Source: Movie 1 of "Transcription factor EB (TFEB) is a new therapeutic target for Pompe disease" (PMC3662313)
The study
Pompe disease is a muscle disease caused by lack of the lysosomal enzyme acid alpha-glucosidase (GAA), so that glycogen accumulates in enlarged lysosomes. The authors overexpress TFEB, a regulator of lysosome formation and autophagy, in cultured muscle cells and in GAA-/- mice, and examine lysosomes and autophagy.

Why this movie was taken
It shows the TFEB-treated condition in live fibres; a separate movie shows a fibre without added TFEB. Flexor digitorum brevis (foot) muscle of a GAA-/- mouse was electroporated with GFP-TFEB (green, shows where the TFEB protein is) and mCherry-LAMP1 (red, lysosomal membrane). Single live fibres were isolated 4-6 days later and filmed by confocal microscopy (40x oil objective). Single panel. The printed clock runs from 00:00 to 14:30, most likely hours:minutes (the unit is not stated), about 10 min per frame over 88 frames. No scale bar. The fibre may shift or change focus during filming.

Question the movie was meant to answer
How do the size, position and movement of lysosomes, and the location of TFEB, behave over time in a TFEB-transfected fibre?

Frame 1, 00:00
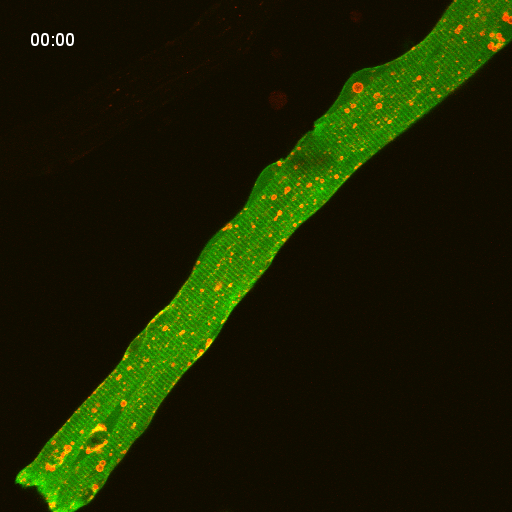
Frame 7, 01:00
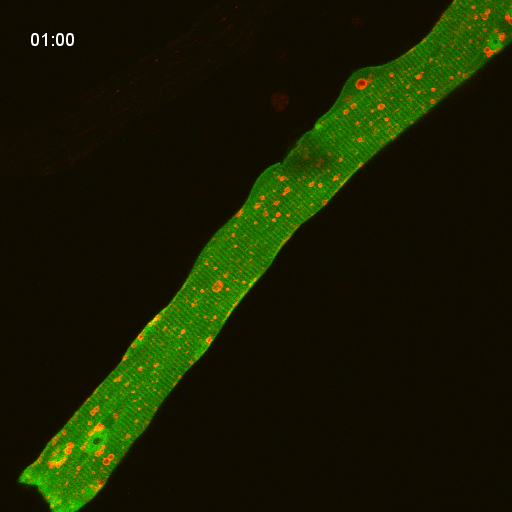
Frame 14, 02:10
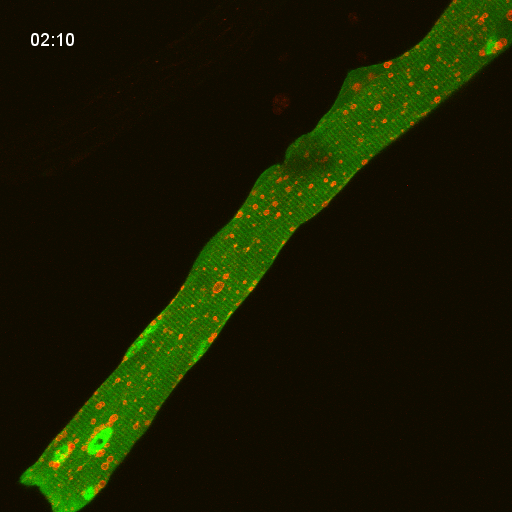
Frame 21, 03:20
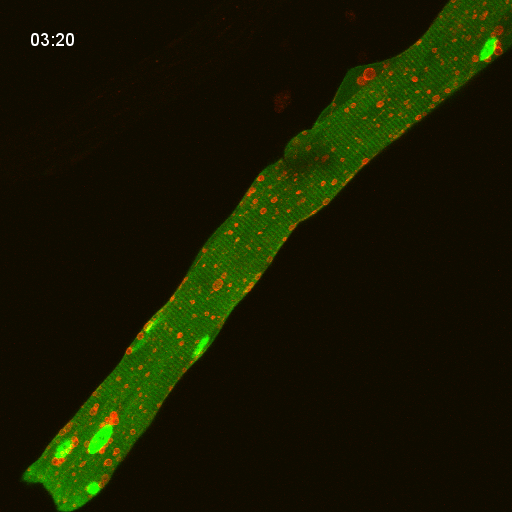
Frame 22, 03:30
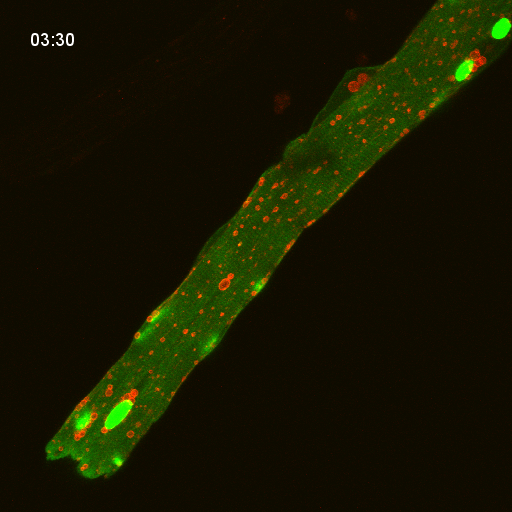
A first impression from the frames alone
TFEB enters several nuclei of one fibre during filming, days after expression began, and then stays there. At 00:00 no nucleus is TFEB-rich and the oval body is dark. By 03:20 separate nuclei hold bright TFEB, and they remain loaded to 14:30. The fibre outline and striations hold still during the rise, so refocusing does not easily explain it. The background treats TFEB as simply overexpressed, yet excess TFEB was evidently retained outside nuclei until something released it. Inference: loss of mTORC1 signalling, calcineurin activation, or stress from isolation, heating or laser exposure. If filming is the trigger, the movie records a fibre switching state and not a steady TFEB-treated state, which matters for comparison with the untreated fibre.

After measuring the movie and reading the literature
Filming stress drives TFEB into muscle nuclei
In a living Pompe muscle fibre kept under the microscope, the lysosome-regulating protein TFEB moves into all six nuclei that could be followed within about four hours, which the authors themselves report and attribute to the stress of filming.

A muscle fibre that makes extra TFEB does not automatically hold it in its nuclei. In Movie 1, 6 of 6 nuclei followed begin no more than about 1.1 times as bright as the cytoplasm and reach at least 2.2-2.9 times by 03:20. Raw nuclear brightness rises in all six, so this is not only cytoplasmic bleaching, and red signal in the same areas does not rise in five of six. The oval nucleus is in plane from the start and fills around a nucleolus-like hole; the image shifts by about a pixel or less. The observation is confirmed.

The untested parts come first for the cause. No unilluminated fibre, GFP-alone fibre, z-stack or inhibitor test exists here, so light, temperature, medium and isolation are not separated, and mTORC1 or calcineurin is inference. Movie 3 counts against filming alone: its nuclei are full at 00:00 and three of four decline under filming. For the stress explanation, Movie 8 repeats the filling, from zero bright bodies to ten, and fixed, unfilmed fibres in Fig S6C have blue nuclei without obvious TFEB, though only by eye and in a few stills.

The 'then stays there' part needs care. Five of six nuclei stay bright. Cytoplasm dims sharply at frames 22-25, where the fibre also changes shape, then partly recovers. I tested whether nuclei unload as cytoplasm recovers: the slow trends oppose each other, but the link is not significant after differencing, so I do not claim reversal in this movie.

The paper already reports the main result: stress from hours of time-lapse microscopy caused massive translocation of TFEB into nuclei, illustrated at 0 and 4 h in Fig 4B. The reader's point that the movie records a fibre switching state is sound and acknowledged by the authors. The untreated control carries no labelled TFEB, so its lack of bright nuclei tests only the measure, not the biology.

What is left beyond print is small: in one fibre, Movie 3, nuclei unload and then reload in step over the last hour or so, while red is nearly steady. That fibre is damaged and one of its four nuclei does not follow. Reversible and biphasic TFEB shuttling is known in HeLa cells (PMC6098152; PMC4896000). I score the finding as real, ordinary and in the source paper. Its practical use is a caution: lysosome behaviour late in such movies reflects acutely activated TFEB.

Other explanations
1. Refocus onto already loaded nuclei: 0.03 as the main cause in frames 1-21. Against: oval nucleus and its hole in plane while filling, shifts about 1 px or less, red in the ROIs does not rise in 5 of 6. For: top-edge red rises and its green plateaus; shape change at frame 22; tip nucleus fades. No z-stack.
2. Faster bleaching of cytoplasm: 0.02 as main cause. Against: raw nuclear green rises in 6 of 6. For a contribution: red and cytoplasmic green both fall.
3. General GFP entry or nuclear-barrier failure in a dying fibre: 0.07. Against: nuclei exceed cytoplasm several-fold and exclude GFP from nucleolus-like holes. No GFP-alone movie; sd2 shows 0 bright bodies >40 px at 11 sampled times but carries GFP-LC3, a different protein.
4. Isolation or culture response independent of illumination: 0.15; cannot be separated. sd3 loaded at 00:00 favours some role for fibre condition.

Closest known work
Nearest: PMC3662313 (source; opened in passages and figures): same construct, fibres, finding and stress explanation; only quantification is added here.
PMC6098152 (opened in passages): TFEB-GFP in HeLa cells shuttles continuously and leaves nuclei within 20 min of refeeding via CRM1 and mTOR; same reversibility, different cell and trigger.
PMC4896000 (opened in passages): nutrient deprivation in HeLa raises nuclear/cytoplasmic TFEB to 1 h, falls to 5 h, rises again at 15 h; same biphasic form, population-based, not muscle.
PMC6294013 (abstract only): mTORC1 phosphorylation and 14-3-3 retain TFEB in cytoplasm.
PMC5678083 (abstract only): AAV-TFEB in Pompe mice; no live redistribution in the opening shown.
Left as new: only the decline and in-step late reloading of nuclei within one muscle fibre (sd3), in one movie.

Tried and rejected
Splice or display rescaling: background 12.0 to 11.0; the only large jump is the shape change at frame 22. Drift: about 1 px or less. Bright-body measure finds up to 11 bodies in sd8 and 0 in sd2, so it can detect a positive. Partial unloading in Movie 1: rejected as established, since differenced correlations are weak (-0.41, p 0.19; -0.08, p 0.53), one nucleus per window goes the other way, and the deep blob shows no clear unloading. First script failed on an import. Searches on light-induced or live-muscle TFEB translocation found no closer paper.

